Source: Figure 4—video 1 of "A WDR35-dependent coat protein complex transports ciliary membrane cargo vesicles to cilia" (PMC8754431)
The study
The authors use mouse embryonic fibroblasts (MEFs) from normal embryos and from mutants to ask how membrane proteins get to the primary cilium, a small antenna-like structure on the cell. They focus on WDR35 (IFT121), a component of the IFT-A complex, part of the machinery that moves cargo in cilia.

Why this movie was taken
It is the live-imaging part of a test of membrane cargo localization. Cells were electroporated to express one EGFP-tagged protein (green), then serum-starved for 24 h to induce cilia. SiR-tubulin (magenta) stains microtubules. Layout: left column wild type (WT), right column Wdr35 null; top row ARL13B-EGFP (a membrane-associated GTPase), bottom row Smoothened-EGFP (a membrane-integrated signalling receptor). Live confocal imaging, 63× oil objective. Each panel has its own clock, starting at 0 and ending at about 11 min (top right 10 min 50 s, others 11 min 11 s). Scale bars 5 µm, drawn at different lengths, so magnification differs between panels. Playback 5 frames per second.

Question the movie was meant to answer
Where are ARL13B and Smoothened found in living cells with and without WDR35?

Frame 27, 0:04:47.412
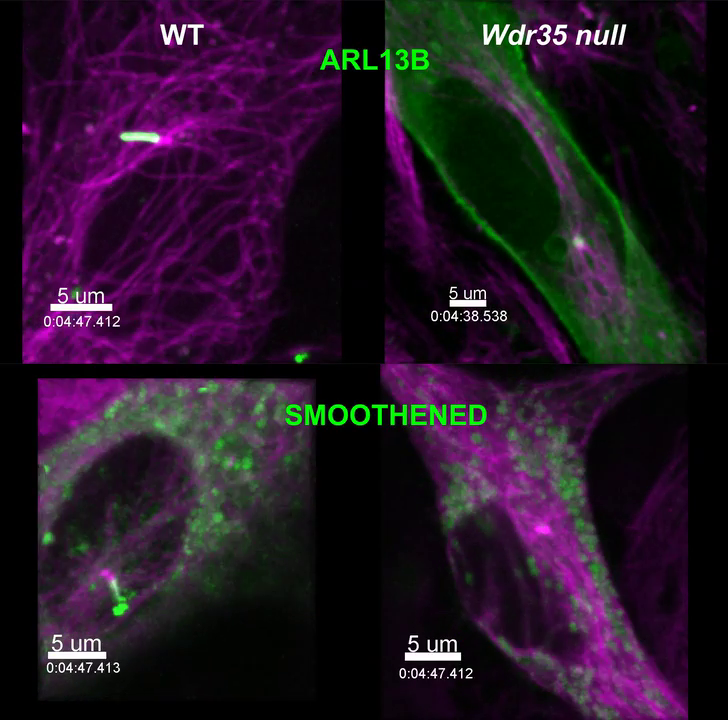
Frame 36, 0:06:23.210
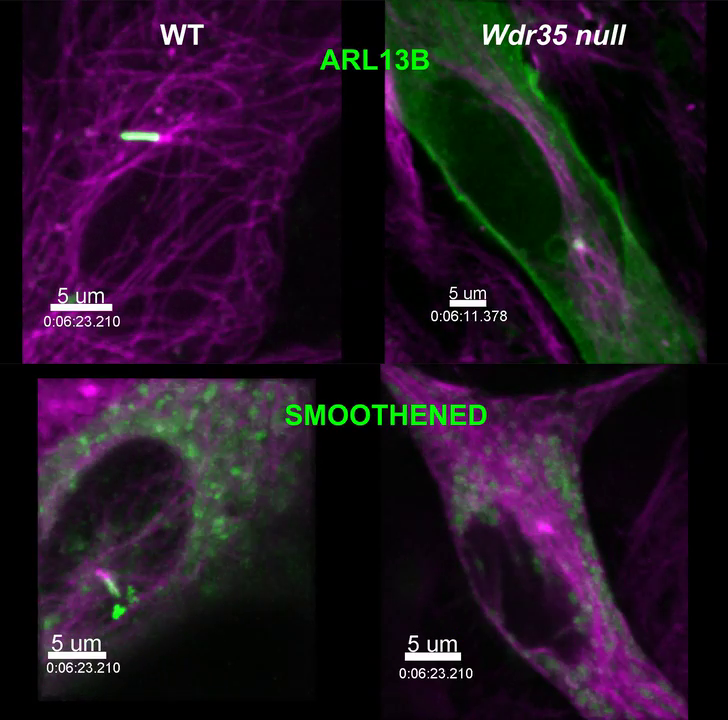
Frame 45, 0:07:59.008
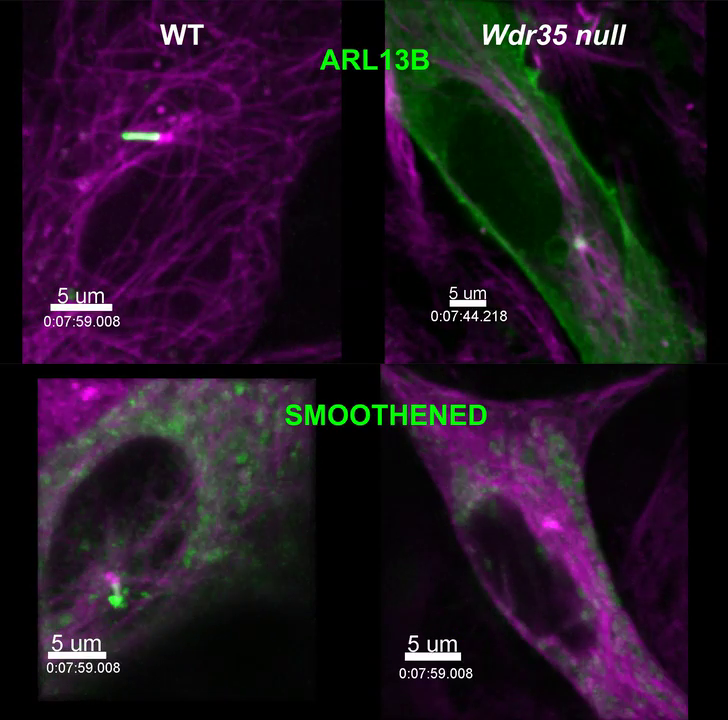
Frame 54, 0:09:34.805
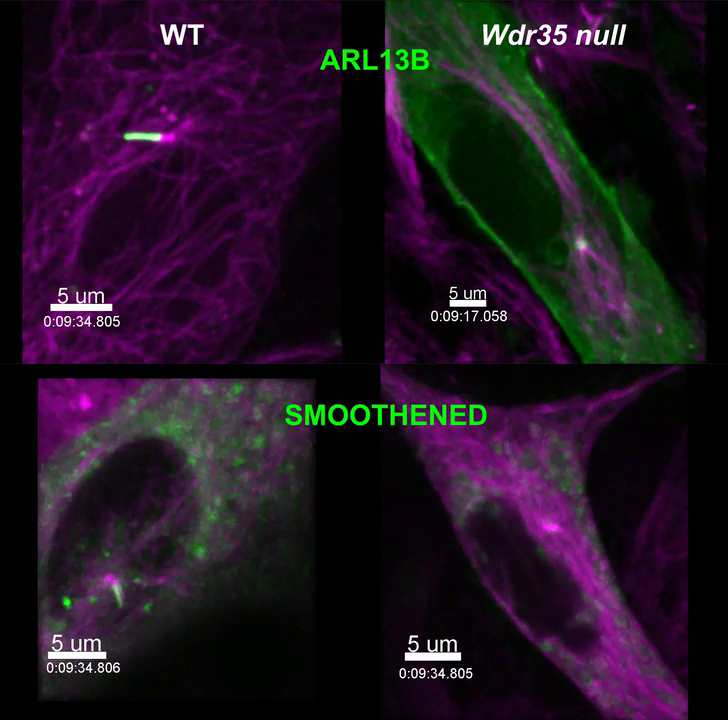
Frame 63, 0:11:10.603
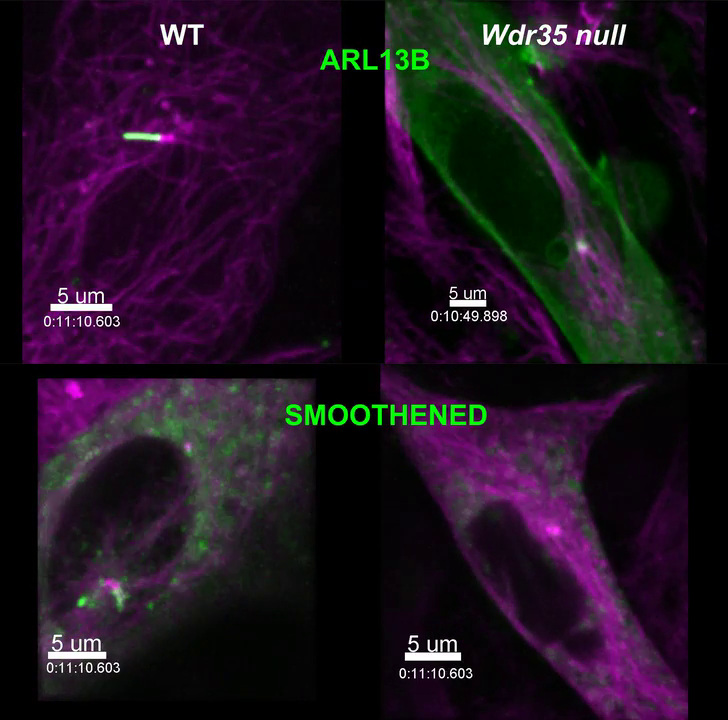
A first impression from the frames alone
Smoothened cilium loses its distal bulk between two time points and a separate receptor-positive body appears to one side. Seen: a lobed cap sits on the shaft at 7:59 and spreads sideways at 8:30. At 9:02 a bare tapered shaft remains, with a compact Smoothened body a few micrometres to its side. The body recedes by 9:34 and is nearer again by 11:10. Known: cilia in other cells can shed receptor-bearing ectosomes. Inference: this could be ectosome release from an unstimulated cilium with intact IFT-A, or a tethered tip. The break is unsampled, the body carries only part of the cap's signal, and it reverses direction, so a carrier beneath the tip remains possible.

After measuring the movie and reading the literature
Receptor-rich blob leaves a cilium's tip
In the one normal mouse fibroblast filmed with this receptor, a bright blob of Smoothened at the tip of the cilium leaves within one 32-second interval while the shaft stays unchanged, and a smaller bright blob appears nearby; this may be a shed piece of cilium, a kind of event already known in fibroblasts, but whether the blob was ever part of the cilium is untested.

What would decide this case cannot be tested here: a surface label, the raw z-stack and faster sampling are absent. The one motion test available came out weak.

Primary cilia can shed membrane from their tips. In 1 of 1 wild-type Smoothened-EGFP cilia in this movie, a bright, tubulin-free cap sits at the shaft's end for 17 of 17 time points up to 8:31 and is gone at 5 of 5 from 9:02. Samples are 32 s apart, so the break is unseen. Across it the shaft does not change (green 65 to 64; tubulin 218 to 223), which rules out focus loss or bleaching as the main cause. A smaller body is then the panel's brightest object. It holds 33% of the last cap signal at first and 56% at most, recedes to 4.0 um from the tip and returns to 2.9 um.

Several measurements speak against a clean cut from the cilium. At 5:51-6:23 the cap already stands 1.1-1.6 um beyond the tubulin tip, across a gap that falls nearly to background (36 against 32), and by 7:27 it touches again. Steps of cap and tip correlate weakly (0.29, p 0.052), and not at all after 5:19 (0.06). At 0:32 some cytoplasmic vesicles are almost as bright as the cap. At 9:02 the body overlaps the place of an older faint spot, though that spot is seen apart from it at 9:35.

I still favour release of a ciliary tip body, at 0.48. A docked cytoplasmic carrier has 0.32 and a persisting thin tether 0.13. That the body lies outside the cell, came from the cap, or needed actin is untested.

Nothing repeats: 0 of 2 other movies film Smoothened, and the single WT ARL13B cilium in this movie shows no loss.

The paper prints the capped cilium in Figure 4B without comment, and in the passages read reports tip ectosomes only by electron microscopy, as more frequent in Dync2h1 mutants than WT. Figure 8 counts vesicles around and fusing with cilia, not released ones.

The nearest paper I opened, PMC8789910, already states decapitation in about 20% of fibroblasts without serum; PMC11724091 counts live receptor ectocytosis in MEFs. What is left as new is small: Smoothened in one unstimulated primary cell, and a separate-and-rejoin phase before departure.

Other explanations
1. Cytoplasmic carrier or endosome cluster docked beside the tip, never ciliary membrane: about 0.32. For: gap and rejoining; weak step correlation, absent after 5:19; Smoothened-positive puncta move around the tip; at 0:32 cytoplasmic vesicles are almost as bright. Against: 17 of 17 time points at the tip and outshining other vesicles later on. Not excluded.
2. Tip membrane still tethered by a neck too thin to see: about 0.13. For: gap and rejoining; body stays within about 4 um. Against: no bridge visible at 9:02-11:11. Not excluded.
3. Cap left and an unrelated vesicle, perhaps overlapping the older faint spot, brightened or came into focus: about 0.05. For: body lies about 0.6 um from that spot at 9:02. Against: faint spot persists separately at 9:35.
4. Focus, bleaching, drift, splice: about 0.02. Cytoplasmic vesicles fade (99th percentile 223 to 101), but shaft green and tubulin are flat across the break and frame repeats are understood.

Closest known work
Nearest opened: PMC8789910. NIH3T3 fibroblasts; swelling then a vesicle leaving the cilium tip; cites ciliary decapitation in about 20% of cells without added serum and argues for constitutive fission. Same: tip release in unstimulated fibroblasts. Differs: 5HT6 marker, mostly PIP2-induced, cilium shortens on average.
PMC11724091 (opened): live WT and Bbs4-KO MEFs with GPR161-mCherry, non-treated or SAG; tip foci about 0.5 um and ectocytosis events counted. It says mere overexpression of GPCRs is insufficient to activate ectocytosis, which speaks against an easy overexpression account. Differs: GPR161, 1 min frames.
PMC9438925 (opened review): lists Wang 2019 (RPE1, Smo, released at tip), Chacon-Heszele 2014 (MDCK, Smo), Huang 2016 (RPE, Smo), Phua 2017, Nager 2017; those primary papers not opened.
PMC6219037 (opened): glioblastoma ARL13B-GFP tip excision; notes excised tips in fibroblasts lack acetylated tubulin.
PMC12570150 (abstract only): Smo at cilium tips without IFT139; no release in abstract.
Left as new: Smoothened-EGFP in one unstimulated primary WT MEF, and the part-and-rejoin phase before departure.

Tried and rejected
Cap-tip positional correlation (0.69, 0.88) as proof of attachment: withdrawn, since drift inflates it; the step test gives 0.29, p 0.052, and 0.06 late. Signal conservation as proof of release: failed, 33-56% recovered with clipped pixels. Uniquely bright cap: narrowed, near-equal vesicles at 0:32. Pre-existing faint spot as the body: much dimmer and seen apart at 9:35, but overlapping at 9:02. Focus, bleaching, drift, repeats: rejected. ARL13B cilium as positive control: no release, so no second case; the first attempt in a check crashed.

